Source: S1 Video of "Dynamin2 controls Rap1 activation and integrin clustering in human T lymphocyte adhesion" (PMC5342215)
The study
The authors ask whether dynamin2, a large GTPase best known for its role in endocytosis and membrane fission, has a part in integrin-dependent adhesion and migration of human T cells. They use chemical inhibitors, siRNA knockdown, adhesion and migration assays, biochemistry and microscopy.

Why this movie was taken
It is part of the basic description of dynamin2 in adherent T cells; no inhibitor is mentioned. A live Jurkat E6.1 T cell overexpresses human dynamin2-eGFP and Lifeact-RFP (a marker of F-actin). It sits on a surface coated with the integrin ligand ICAM-1-Fc and activating anti-CD3 and anti-CD28 antibodies. The confocal focus is on the basal plasma membrane, shortly after the cell was exposed to the surface. Columns from left: dynamin2-eGFP (grey), Lifeact-RFP (grey), merge (dynamin2 green, Lifeact red). The upper row enlarges the boxed area of the lower row. One image every 5 s for about 5 min, 37°C; clock at lower left. Scale bars: 20 µm (lower row), 10 µm (upper row).

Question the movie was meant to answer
How is dynamin2 distributed at the side of the cell facing the coated surface, relative to F-actin, and does this change over time?

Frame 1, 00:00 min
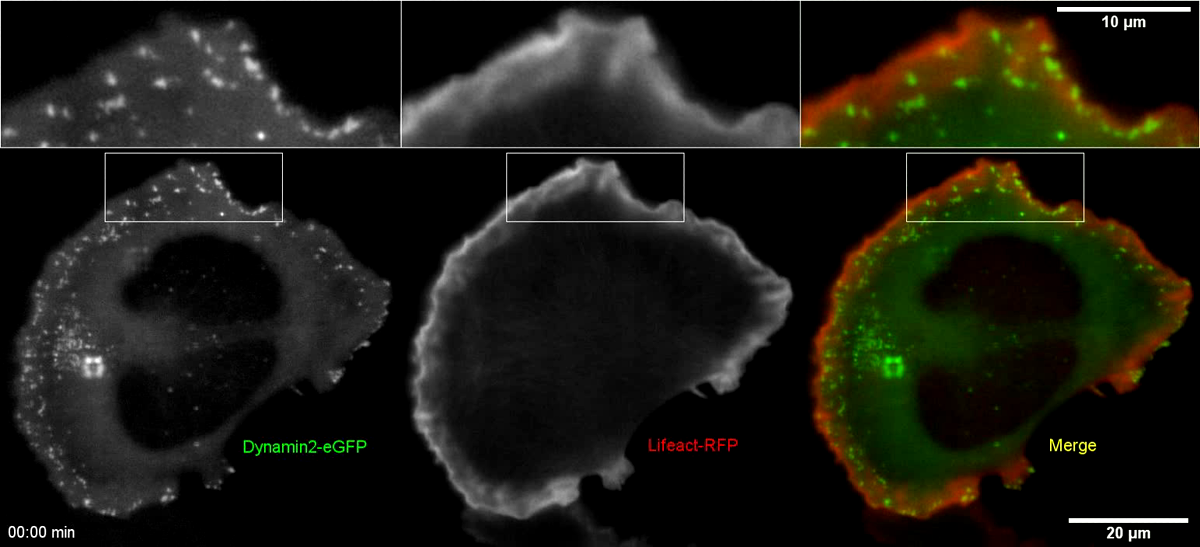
This Jurkat cell is spreading on a surface that engages two receptor systems: ICAM-1 binds the integrin LFA-1, while anti-CD3 and anti-CD28 trigger the T cell receptor and its co-receptor. In T cells generally, these signals drive Arp2/3-dependent actin assembly at the edge, while LFA-1 anchors the membrane and couples to the moving actin. Dynamin2 assembles around membrane necks and severs them by hydrolysing GTP; it also binds actin regulators such as cortactin. The movie asks where it gathers on the contact face, and whether that place tracks F-actin.

The cell is already widely spread and has built a lamellipodial actin rim around most of its margin, leaving the centre poor in F-actin. The rim nearly vanishes along one smooth, concave side, which is probably not protruding. Dynamin2 is partly diffuse in the cytoplasm and largely excluded from two nuclear lobes (or two nuclei), but it also forms discrete puncta, densest in the peripheral band. In the enlargement many lie within or just behind the actin rim, and some reach the very edge. They could be endocytic sites, adhesion-linked assemblies or both; one frame cannot tell. The bright cluster beside the nuclear region may be an endosomal or Golgi-associated pool, or an overexpression aggregate.

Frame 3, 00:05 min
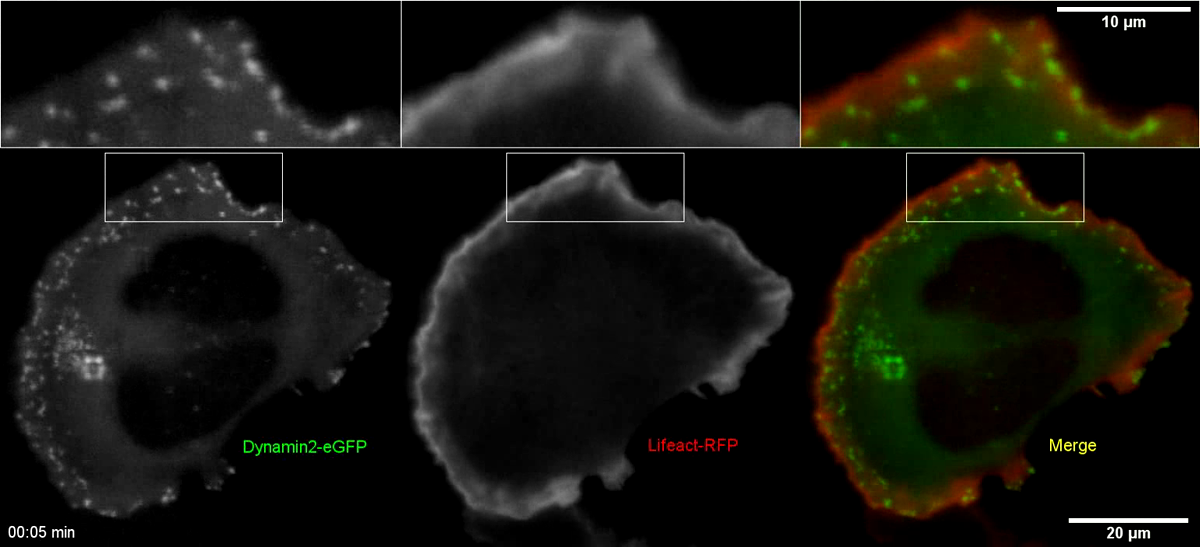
The cell holds its arrangement over these 5 s: the actin rim keeps its outline, and nearly every distinct dynamin2 punctum in the enlarged margin can be matched to one at the same place. Most dynamin2 assemblies at the contact face therefore last at least this long and are probably held at the membrane or by the cortex, rather than being freely drifting vesicles.

In spreading Jurkat cells, peripheral actin typically flows inward at around 0.1 µm/s, enough to carry a tightly coupled punctum about half a micrometre in this time. No such shared inward shift is visible, which hints that these puncta are not simply riding the flow, though one interval is weak evidence. Nor does their persistence exclude endocytosis, since dynamin at clathrin-coated pits often stays for tens of seconds. The fainter inner puncta look weaker, but the whole image is softer, so I would not read this as disassembly.

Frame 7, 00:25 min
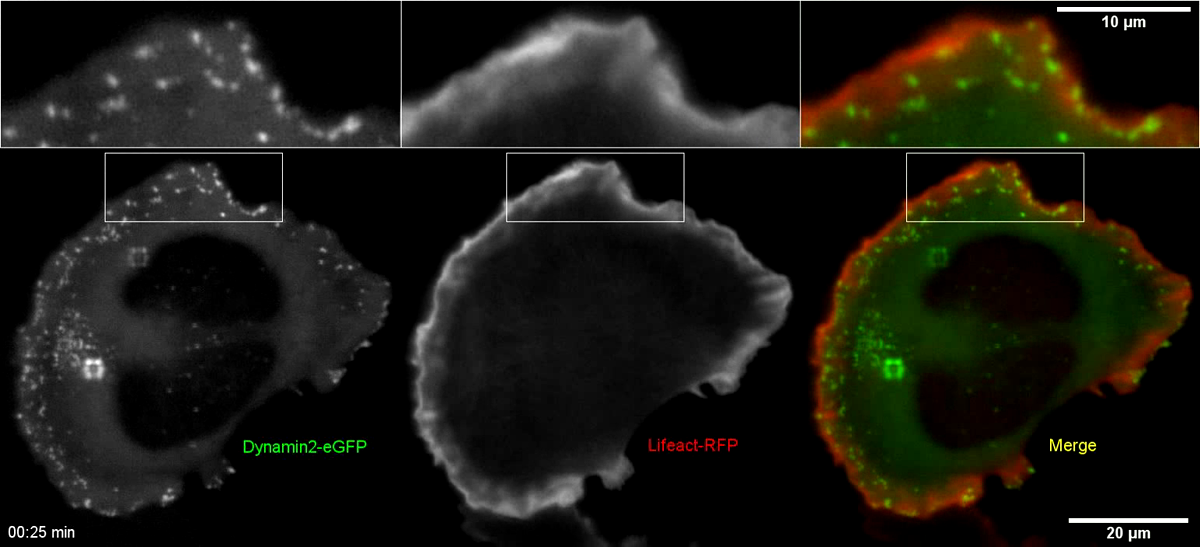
The cell keeps its dynamin2 assemblies almost fixed while the contact edge neither advances nor retracts appreciably. Most of the prominent puncta in the enlarged margin can be followed through the full 20 s, some within the actin rim and others just behind it. In Jurkat cells actin flow falls from about 0.1 µm/s at the edge to about 0.04 µm/s in the lamella (PMC4956410), so tightly coupled puncta should have moved roughly 0.7–2 µm inward. Their lack of a shared shift strengthens the earlier inference: most are not riding such a flow. They are probably held at the membrane, perhaps at slow endocytic sites or integrin-linked assemblies, although the flow itself is not measured here. The steady edge could mean that actin polymerisation balances inward flow, or that both are slow.

The fainter inner puncta are clear again, which supports leaving their earlier dimming unread. The rim's apparent strengthening likewise follows sharper focus. A dynamin2 feature beside the nucleus, until now only a faint broken outline, is a clear square ring. Its geometric form, shared with the bright cluster, probably reflects how a bright object above the focal plane is imaged, so neither outline should be read as organelle shape.

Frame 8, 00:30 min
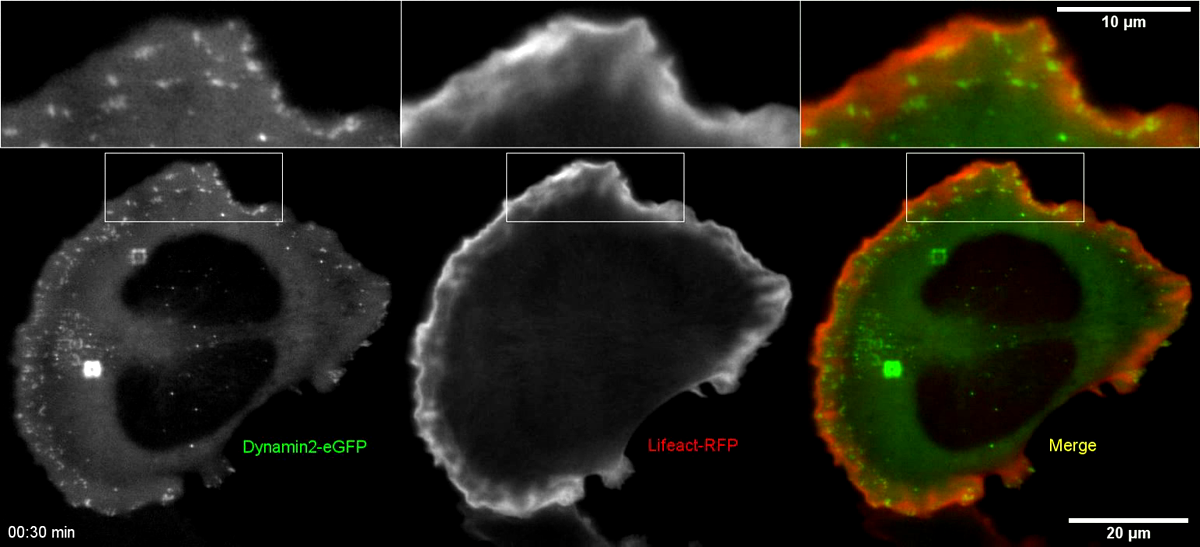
The cell keeps its outline and its dynamin2 pattern over these 5 s. Most of the larger puncta in the enlarged margin stay in place, so they now persist across the 30 s watched so far, with no shared inward shift.

Puncta dim around the whole periphery while the cytoplasmic dynamin2 between them brightens. A cell-wide release from the membrane could look like this, but such synchrony is unlikely without a trigger. More probably the focal plane has moved slightly up into the cell, so I would not read it as disassembly. If so, the puncta sit in a thin layer at or near the basal membrane, whereas the actin rim extends higher. F-actin in the rim is in fact crisper, with folds and inward-pointing ribs at the pointed lobe that could be small ruffles or bundles. These were already faintly present, so they are not new assembly.

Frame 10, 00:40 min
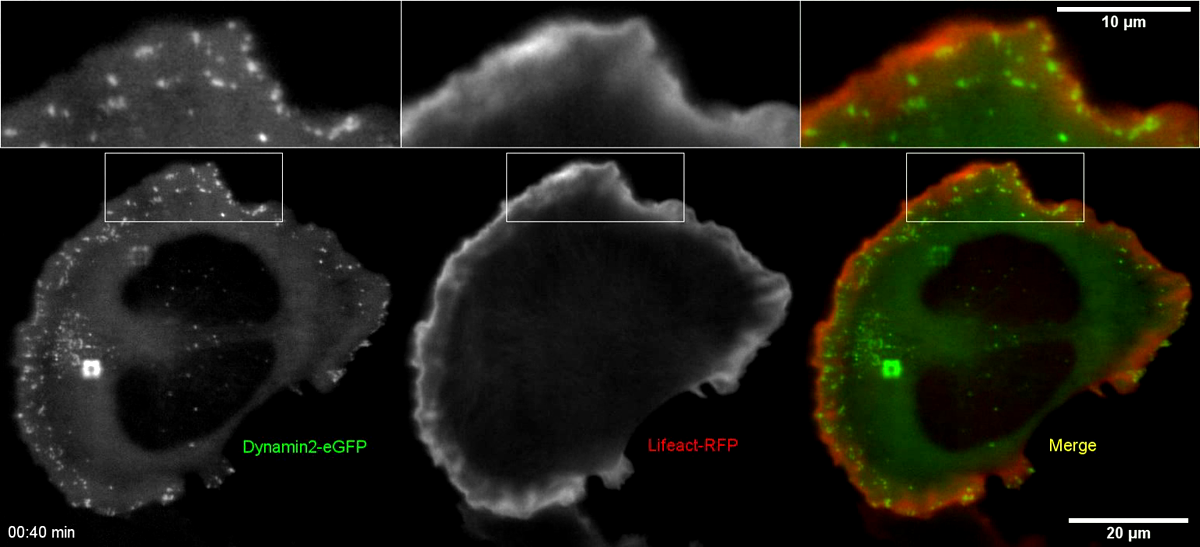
The cell's dynamin2 assemblies have outlasted their apparent dimming. Puncta around the whole periphery are bright again, and in the enlarged margin most of the larger ones occupy the positions they held before. Disassembly followed by assembly at so many of the same sites within 10 s is improbable. The diffuse cytoplasmic dynamin2 and the F-actin rim weaken as the puncta recover, which fits the focus returning to the basal membrane and supports placing the puncta in a thin layer there. The softer rim and fainter ribs at the pointed lobe are therefore not good evidence of actin loss, especially as the edge neither retracts nor advances.

Many puncta have now lasted about 40 s. In other cells dynamin2 often peaks for only some 10–20 s around vesicle scission, so these are probably not mostly single scission bursts. Long-lived clathrin plaques or adhesion-linked assemblies fit better, though overexpression could also prolong them.

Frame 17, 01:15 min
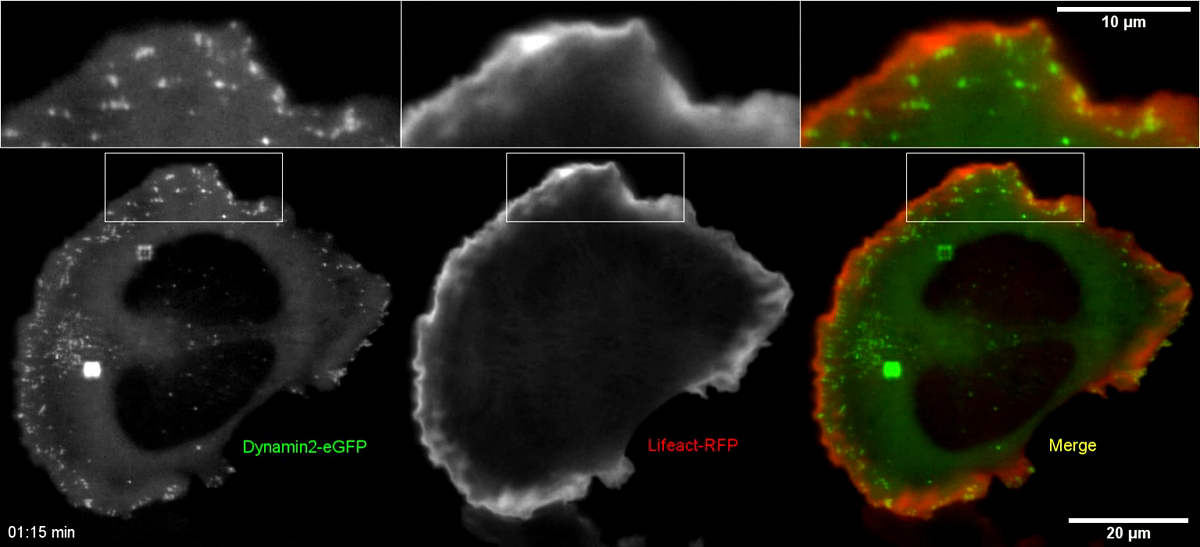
The cell is now remodelling parts of its margin while most dynamin2 assemblies stay put. On the shoulder beside the concave notch in the enlarged region, F-actin builds up gradually and the edge creeps outward by 0.4–0.9 µm in 35 s. F-actin also concentrates locally along the opposite flank of the lobe. Renewed Arp2/3-driven assembly is a probable cause, with polymerisation slightly outpacing any inward flow. The neighbouring margin, between the shoulder and the cell's pointed lobe, does the opposite: it draws in by nearly half a micrometre, and its F-actin falls from about two thirds to under half of the level in the broad rim elsewhere. A focus drift would affect the whole rim alike, so it does not explain gain and loss side by side.

Most large puncta can still be matched, so many have now lasted about 75 s, favouring stable plaques or adhesion-linked sites over single scission events. A few fainter ones near the lobe's tip weaken, so the population is not wholly static. At the shoulder, the dynamin2 cluster changes shape and sits within the strengthening F-actin. Elsewhere actin gains without a matching dynamin2 gain, so the two share the peripheral zone but do not rise together everywhere.

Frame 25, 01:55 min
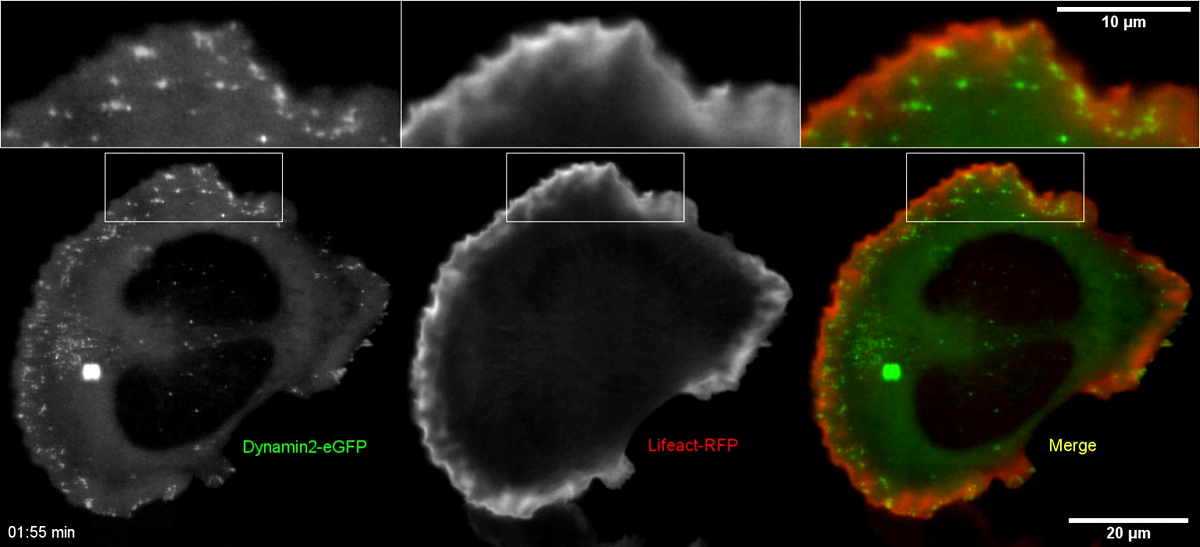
The cell continues to build one margin while giving up the next. In the notch beside the shoulder, a small F-actin-rich projection emerges over tens of seconds and advances by roughly 1 µm, slow growth that probably reflects local Arp2/3-driven assembly only slightly exceeding inward flow. Between the shoulder and the pointed lobe, the margin instead draws in by about 0.6 µm and keeps only about a third of the F-actin seen in the broad rim elsewhere, leaving a smooth, thin edge with few dynamin2 puncta. Lost protrusive assembly with weakened adhesion is probable, though neither is reported here. On the opposite flank of the lobe, the dense F-actin patch disperses as the edge becomes scalloped and the actin band gains inward folds, so that concentration was transient, perhaps a small ruffle folding back or relaxing.

Most large dynamin2 assemblies behind this flank keep their places through the actin rearrangement, some now for nearly two minutes, so they probably do not depend on the momentary density of the rim. At the shoulder, the dynamin2 cluster resolves into several puncta spread through and behind the advancing actin, but the brightest new F-actin tip has no matching punctum. Dynamin2 may remodel near protrusion without marking its leading tip.

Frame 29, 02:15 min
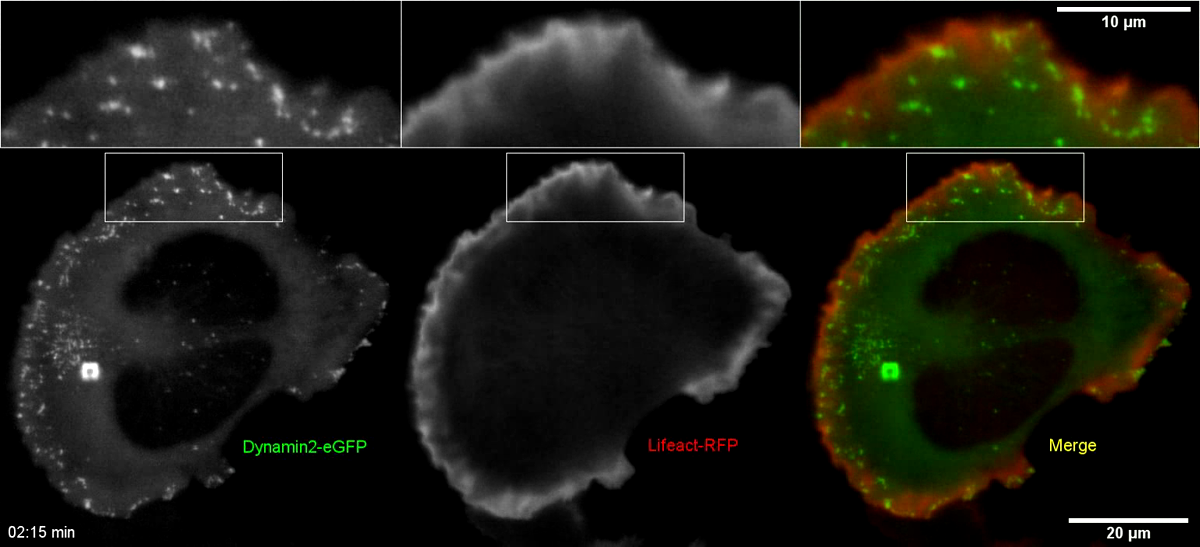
The cell continues to remodel the shoulder by the notch while leaving most of its dynamin2 assemblies in place. The F-actin-rich projection there is not a brief ruffle: it thickens and brightens over the first 15 s, advances by about half a micrometre and remains at the end. The neighbouring edge becomes more rounded and moves out by a similar distance. Local Arp2/3-driven assembly slightly outpacing inward flow is a probable explanation. The actin-poor margin toward the pointed lobe keeps retracting meanwhile, by up to about 0.8 µm.

In the last 5 s, F-actin softens around the whole rim and puncta sharpen around the whole periphery. As before, this opposite change fits focus settling onto the basal membrane, so I would not read it as actin loss or a general dynamin2 recruitment.

Most large puncta behind the lobe's flank keep their positions, again arguing against shared inward transport. At the shoulder, dynamin2 remains in an arc of puncta behind the edge. Within the body of the projection, however, a diffuse dynamin2 accumulation builds up about 1 µm behind the tip, to roughly half the contrast of the stable sites. It was already rising before the final focus change, so it is probably new assembly on recently gained membrane. The tip itself still has no obvious punctum.

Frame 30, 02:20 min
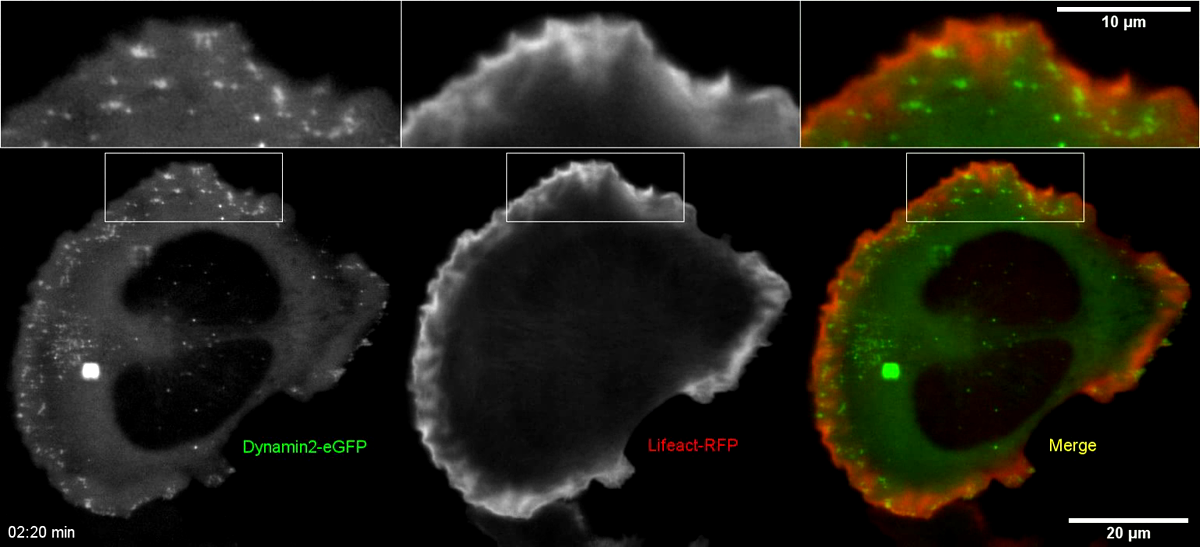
The cell keeps its footprint and its main dynamin2 sites over these 5 s. Puncta dim around the whole periphery while cytoplasmic dynamin2 brightens and the F-actin rim sharpens, the reverse of the previous step. This again fits the focus rising slightly above the basal membrane better than cell-wide dynamin2 release coupled to an actin burst. The recurring pattern strengthens the view that most puncta lie in a thin basal layer, while the actin rim extends higher.

In this plane the rim shows ribs and folds around the lobes, probably small ruffles or bundles already present. The projection by the notch looks more pointed, but any advance is only a few tenths of a micrometre, and its tip still lacks a clear punctum.

The large puncta behind the lobe's flank remain in register despite dimming. A compact dynamin2 spot stands out farther inward, near the shoulder; it could be a vesicle just above the membrane, but one frame cannot show whether it is newly formed or newly in focus.

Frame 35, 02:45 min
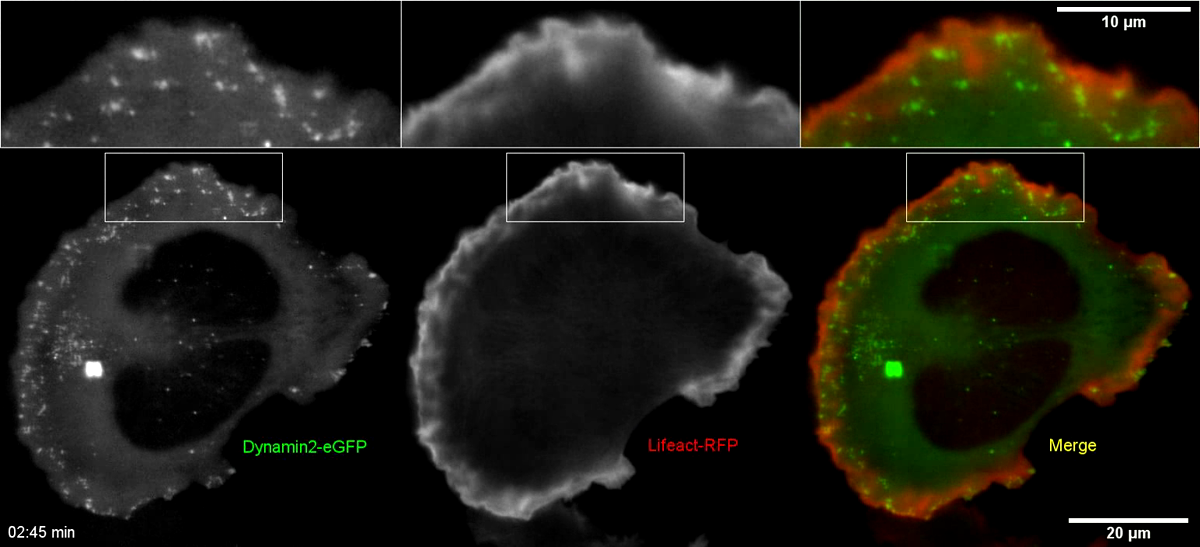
The cell reshapes the actin at its lobe and shoulder without displacing most of its older dynamin2 assemblies. At the lobe's tip, a broad F-actin patch condenses over about 15 s into a narrow, inward-pointing rib whose F-actin moves inward at roughly 0.03 µm/s, probably a small ruffle folding or filaments being bundled and carried by slow flow. Between the tip and the notch, the margin fills out by 0.6–0.8 µm beside the projection, which looks blunter as its neighbouring edge catches up. This suggests that local Arp2/3-driven assembly has spread sideways rather than extending a single spike. The margin toward the pointed lobe retracts by another 0.5–0.8 µm.

Many large puncta behind the lobe's flank have now lasted about 2 min 45 s and have not followed the rib inward, further weakening shared transport with actin. The dynamin2 accumulation in the projection has meanwhile condensed into a distinct punctum about as strong as the stable sites, roughly 1 µm behind the edge. It strengthens while F-actin there declines, so dynamin2 assembles after the protrusion forms rather than driving its tip.

The compact inner spot comes and goes, at slightly different places, alternating with a faint diffuse square; this fits a vesicle moving in and out of the plane just above the membrane. In the last 5 s, the actin softens around the whole rim, probably through focus rather than disassembly.

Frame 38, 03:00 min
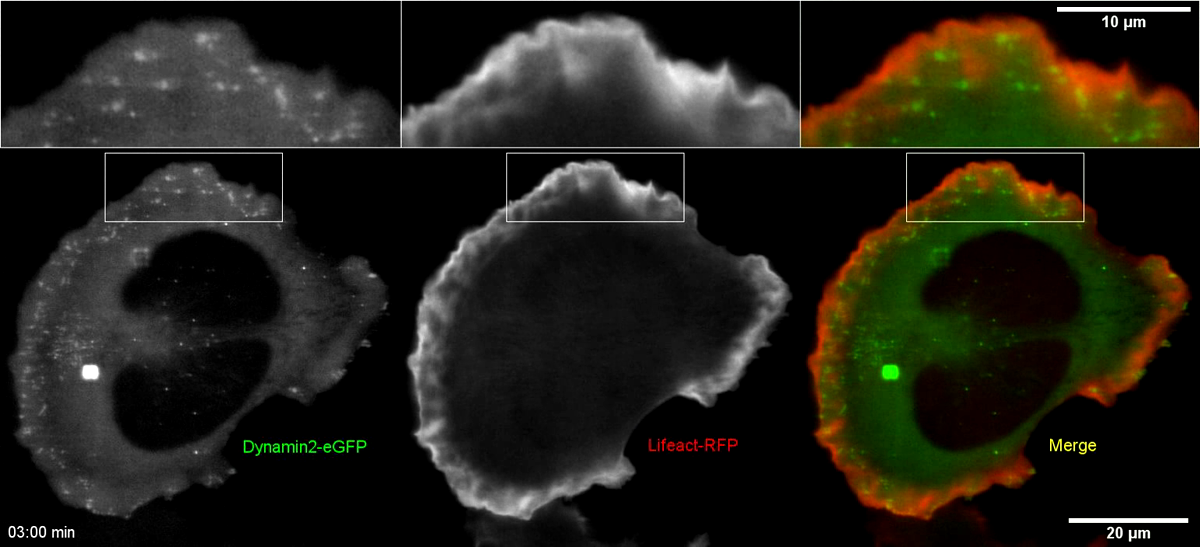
The cell keeps its main dynamin2 sites while the F-actin projection by the notch changes from blunt to pointed. Its tip reaches about half a micrometre farther out, mostly between 02:50 and 03:00, while the edge beside it moves less. Local polymerisation or filament bundling could sharpen it, but over the same seconds F-actin crispens around the whole rim and puncta dim around the whole periphery, the pattern I have attributed to focus rising. The projection also looked pointed at 02:20, under similar conditions, so part of its spike may lie slightly above the basal membrane.

The margin toward the pointed lobe retracts by a further 0.3–0.5 µm and holds only about a fifth of the F-actin of the broad rim elsewhere, so the cell is still trading one margin for another.

The rib at the lobe's tip persists in softer form, so it outlasts a momentary fold. Large puncta behind the lobe's flank remain in register, many now for about 3 min. The projection's tip still lacks a clear punctum, but the newly assembled one about 2 µm behind it persists. Dynamin2 thus marks stable sites behind the edge, including one formed as the margin advanced, with no cell-wide release needed to explain the dimming.

